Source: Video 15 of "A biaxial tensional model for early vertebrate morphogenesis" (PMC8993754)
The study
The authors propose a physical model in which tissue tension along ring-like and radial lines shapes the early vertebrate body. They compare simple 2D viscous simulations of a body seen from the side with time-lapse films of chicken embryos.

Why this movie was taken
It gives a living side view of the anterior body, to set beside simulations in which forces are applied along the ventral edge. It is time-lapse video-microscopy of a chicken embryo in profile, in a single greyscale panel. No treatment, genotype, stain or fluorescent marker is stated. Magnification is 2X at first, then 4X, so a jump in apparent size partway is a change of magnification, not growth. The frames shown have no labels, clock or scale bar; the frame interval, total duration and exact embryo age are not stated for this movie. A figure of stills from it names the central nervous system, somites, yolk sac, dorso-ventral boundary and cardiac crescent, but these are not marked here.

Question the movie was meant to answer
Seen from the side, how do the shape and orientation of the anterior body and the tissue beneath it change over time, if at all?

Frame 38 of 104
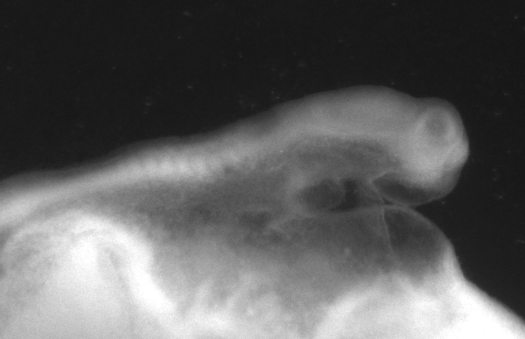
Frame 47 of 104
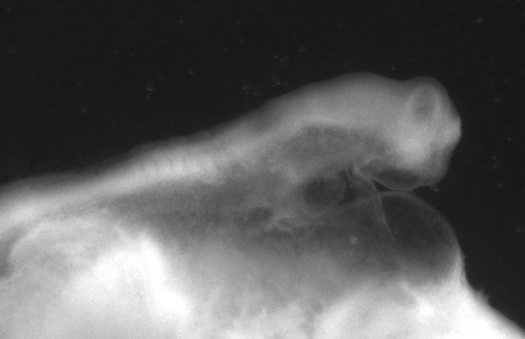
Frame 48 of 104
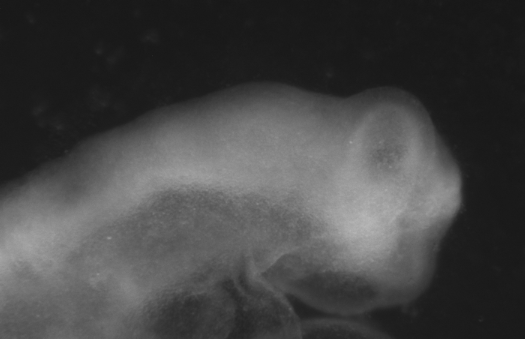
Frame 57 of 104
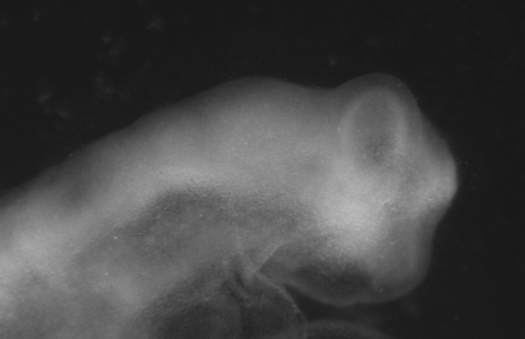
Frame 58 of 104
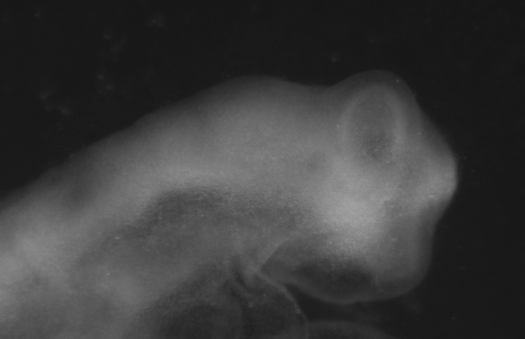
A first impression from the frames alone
The membrane cycle runs as inflation, retreat, then wrinkling, which suggests possible loss of fluid or tension. Seen: the dome swells until about frame 47. At 4X its upper edge lies just under the head, and it fades or drops out of the field by roughly frames 71-77. The smooth wall around the presumed heart becomes visibly folded mainly after frame 93. Inference: the notes treat the swelling and the late folds separately, but their order could reflect one event, with pressure building, the dome subsiding and membrane left slack. The head still lifts while the dome retreats, so dome pressure is unlikely to push the later lift directly. Axis shortening could crumple the wall without fluid loss, and cropping may hide the dome.

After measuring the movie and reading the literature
Blister under chick head swells, then slips away
In one filmed chick embryo, a clear blister under the head swells, its edge then slides out of view, and a nearby membrane later puckers, but the cropped film cannot show whether the blister deflated or whether the two events are linked.

The claim that matters here, that one membrane cycle inflates, deflates and goes slack, needs the dome's volume and a leak test. Neither exists: after the magnification change the dome lies mostly below the frame. What follows is one embryo.

As the head lifts off the yolk, a clear thin-walled dome grows beneath it. Its crest climbs 44 pixels between frames 24 and 47 and its outer edge pushes forward. It is still rising at the last 2X frame. In the 4X half the crest falls 16 pixels and leaves the frame at about 70-72. In 2X units that is about 8 pixels, some 18% of the rise. The reversal coincides with the splice, and the back changes from rising to sinking too, which could explain up to about 40% of the fall but not all of it. The dome does not fade: its rim contrast is steady until it meets the frame edge; brightness steps are exposure changes.

A second, blurred convex edge appears under the chin at about frames 63-70 and advances about 50 pixels along the line sampled. Its identity is unknown, but the region is not simply emptying in view.

The wall around the presumed heart does pucker late. Its departure from a smooth curve is 0.3-0.7 pixel to frame 92 and 1.1-1.7 from frame 98, where an artificial 2-pixel ripple scores 1.5-1.7. Root creases already exist at frames 46-48. Doubled lines seem to start at about 78-84, though a ridge count shows no trend. The wall moves inward 5-6 pixels at frames 62-74, which would suit mild deflation, then outward by up to 17 pixels. An internal dot shifts with it, so that outward move is mostly translation and does not decide between slack and crowding.

Heart-region motion is strong early at 4X, weak from about 66 to 94, and back at 95-98. Without a frame interval a failing heart cannot be judged.

None of five other movies shows the full sequence, and none is a matching profile view. In Video 12 a smooth edge recedes under a flexing head.

The paper uses this film only for head flexure, and Fig. 10 stops before the dome. The nearest known result is the head sinking into a proamniotic pouch, which depends on culture. The order of events is real in this embryo; crowding and cropping are the likeliest reading, at about even odds, and deflation remains untested.

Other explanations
1. One inflation-deflation cycle leaving slack membrane (the first reader), about 18%. For: order of events; real descent of the crest; wall moves inward at 62-74 (39). Against: the puckering wall is not the dome crest; about 25 frames separate crest exit (about 70) from outline puckering (95); root creases predate the retreat; a second edge expands. Not excluded, because the dome is out of the field.

2. Cardiac or culture decline, about 10%. For: motion in the heart region is 4.6 times the body reference at frames 48-57 and 1.2 at 78-92 (27), with doubled wall lines from about 78-84. Against: motion comes in bursts (49-52, 58-60, 63-65, 95-98), as slow sampling of a beat could give; it returns as the outline puckers; the 2X half shows no excess heart motion (27), so absence is weak evidence; the frame interval is not stated.

3. Objective change, reposition, focus or exposure, about 12% as sole cause. For: the crest's reversal and the back's reversal both coincide with the splice. Against: the descent continues for 20 frames inside the 4X run; folds appear while sharpness falls.

4. Fluid shifting from one membrane pocket to another, about 10%. For: near crest goes down while a far edge goes out. Against: untested; the far edge may be a contralateral or defocused surface simply moving with the body.

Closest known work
PMC3960272 (opened, passages), nearest: in chick at HH11-13 the head first rests on the proamnion, then sinks into a pouch of it; in suspension culture it does not sink. Same: thin membranes rearranging under the forebrain, dependent on culture. Differs: no profile time course of a fluid dome, no retreat or wrinkling. Left as new: only a descriptive side-view order of events in one embryo.

PMC10973335 (opened, passages): by the same first author; lowering blood pressure shrinks the brain and unbends the head. Same: pressure linked to head posture. Differs: blood and brain vesicles, not a membrane dome.

PMC5566219 (not opened, abstract opening): somatopleure at the base of the head fold contributes to thoracic wall and heart; possible setting for the puckering wall.

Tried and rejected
Fading of the dome: rejected after dividing by head brightness (27). First ridge search at y>205 missed the crest; redone (10, 27). Refocusing as cause of late folds: rejected (39). Ridge count inside the wall: no trend, so it does not support the by-eye onset at 78-84 (39). Outward bulging of the wall as evidence against deflation: withdrawn, an internal dot moves with it (16). Heart arrest: undecidable (27, 35). Head-tip tracking failed in several late frames and was not used (27). Searches on sub-embryonic fluid, pericardial coelom and flexure mechanics found nothing closer (24, 25, 32, 33).

